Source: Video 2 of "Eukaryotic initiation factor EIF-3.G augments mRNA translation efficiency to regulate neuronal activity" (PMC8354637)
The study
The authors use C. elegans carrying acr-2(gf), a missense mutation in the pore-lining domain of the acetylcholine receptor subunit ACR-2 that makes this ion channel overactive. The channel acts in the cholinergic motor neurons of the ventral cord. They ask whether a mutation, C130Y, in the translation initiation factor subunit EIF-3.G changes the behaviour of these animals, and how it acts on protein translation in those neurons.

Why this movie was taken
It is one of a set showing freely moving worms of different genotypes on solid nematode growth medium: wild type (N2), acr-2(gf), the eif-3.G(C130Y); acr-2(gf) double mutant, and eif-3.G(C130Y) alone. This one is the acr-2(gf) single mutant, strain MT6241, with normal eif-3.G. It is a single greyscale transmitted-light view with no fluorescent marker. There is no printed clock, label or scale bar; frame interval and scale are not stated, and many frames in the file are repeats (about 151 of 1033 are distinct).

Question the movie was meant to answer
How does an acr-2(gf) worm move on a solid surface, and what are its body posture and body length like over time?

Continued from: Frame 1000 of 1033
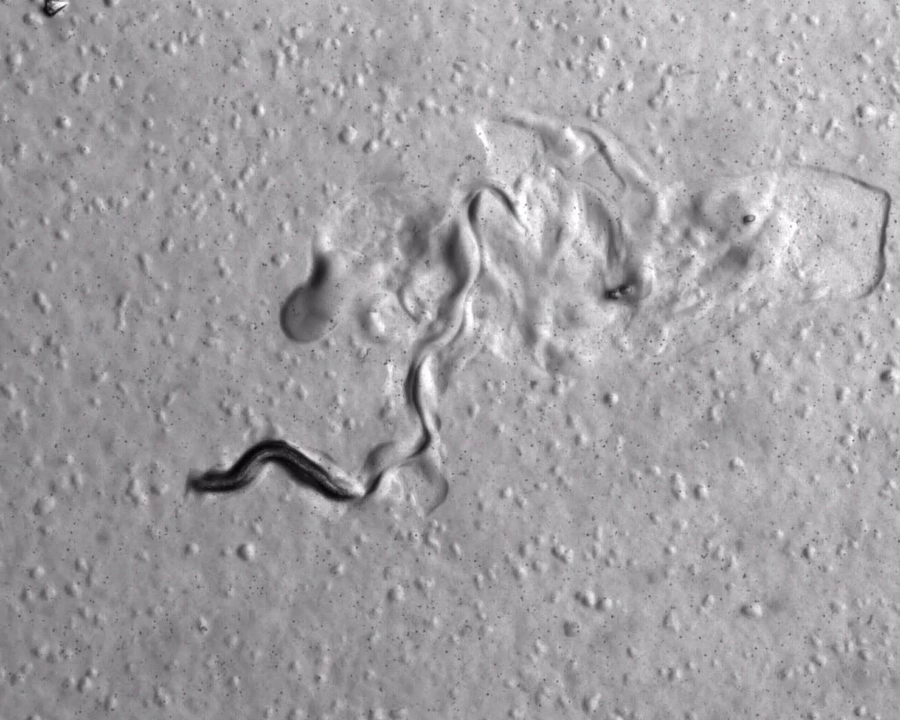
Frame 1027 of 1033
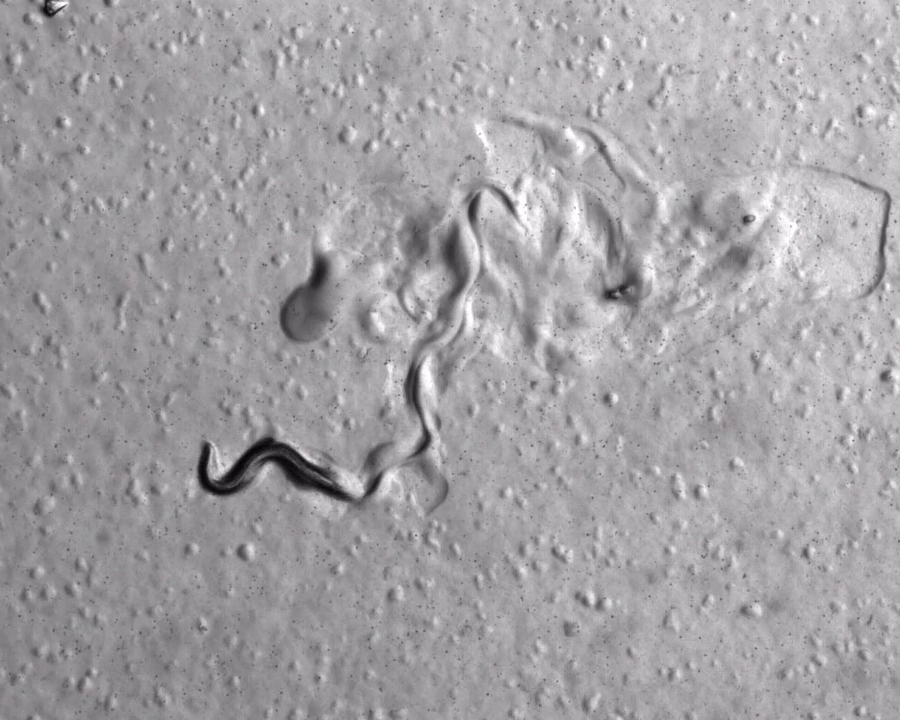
The worm turns its head sharply and lengthens slightly after the doubtful shortening at frame 1000. By 1005 the nose is sharp again and has curled to the opposite side from its earlier downward tilt; the body is then only about 3% shorter than at 919, so much of the loss at 1000 was a blurred or lifted head. The hook grows through 1018–1023, and by 1027 the head reaches out well beyond it, with the neck bent at a steep angle. Muscle on one side of the head and neck must now be shortening much more than its opposite, so alternation has resumed.

Between 1005 and 1027 the body lengthens by about a twentieth while the tail stays almost fixed on the agar. The possible vulval mark still moves a little forward, so the hind body is stretching as the head extends, and the trunk does not measurably change in width. The head's gain therefore comes mainly from unbending and re-lengthening, as after the contraction near frame 705, rather than from thrust. Relief of a weak dorsal and ventral co-contraction would fit, but without a jerk back of the nose or a thicker trunk this is poor evidence for a convulsion. Whole-body crawling has not yet visibly returned.

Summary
In *C. elegans*, cholinergic motor neurons excite muscle on one side of the body, and GABAergic neurons they drive relax the other. A tailward wave of alternating bends then pushes the worm forward. In this acr-2(gf) animal the wave persisted but gave slow, halting progress, roughly one and two-thirds body lengths of track in all. The worm stalled and shortened gradually by about 7% near frames 69–131, recovered by 155, then crawled slowly through repeated head swings (to 331). It made a deep one-sided turn (352–457), its tail stationary from about 401, and slipped as the bend opened (467–517). One abrupt contraction stands out: after slow shortening and thickening from 673, the nose jerked back at about 705, taking the body to about an eighth below its earlier length, with relaxation under way by 719 and nearly complete by 743. Slighter shortenings at about 561 and 1000 are doubtful. Effective crawling occurred at 605–649 and from about 755 to 919. This fits brief dorsal and ventral co-contraction on top of a working locomotor pattern, although neither neuron nor muscle activity was seen.

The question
The movie answers the question partly. This worm crawls forward slowly, alternating short advances with stalls, and keeps sinuous, often sharply hooked postures (frames 265, 517, 790, 1027). Its length is mostly steady, within a few percent. The contraction at 705–715 is the one probable convulsion: in other work convulsions were scored as the nose moving back without the tail moving, about nine per minute in this mutant (PMC2787625). At 561 and 1000 the ends converge mainly because the tail slides forward, and head curling or blur inflates the loss. In the companion wild-type movie the worm travels about 2.7 body lengths in 481 frames in one regular track, against about 1.1 in 1033 frames here; the double mutant also leaves a longer, regular track. With one animal per genotype and no stated frame interval or scale, these movies cannot give true speed or convulsion rate, or prove that the sluggishness comes from acr-2(gf) or is relieved by C130Y.

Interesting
1. The head keeps bending while the trunk loses thrust (673–697, 959–987). The head circuit may be less affected by the overactive channel than the ventral cord. Moderate confidence in the uncoupling, low in its cause. Test: image calcium in head and body muscle together, or express acr-2(gf) in ventral cord neurons only.

2. After shortening, the worm re-lengthens mainly headward while its tail stays almost fixed (131–155, 719–743, and more weakly 1005–1027). Relaxation may start anteriorly, or the bent rear may be anchored in its groove. Moderate confidence in the pattern. Test: track cuticle marks along the body on agar of different stiffness, with muscle calcium imaging.

3. The worm makes its deep turn (352–457) without a visible preceding reversal, and shows no sustained backward crawling, only a small backward shift at about 705. In other work, deep turns often follow reversals, and the forward-command AVB neurons are needed for acr-2(gf) convulsions to begin (PMC3642046). Overactive motor neurons might bias the circuit toward forward movement, but low confidence: one animal and unknown duration. Test: score reversals, turns and convulsions in many timed recordings of all four genotypes, with and without AVB.

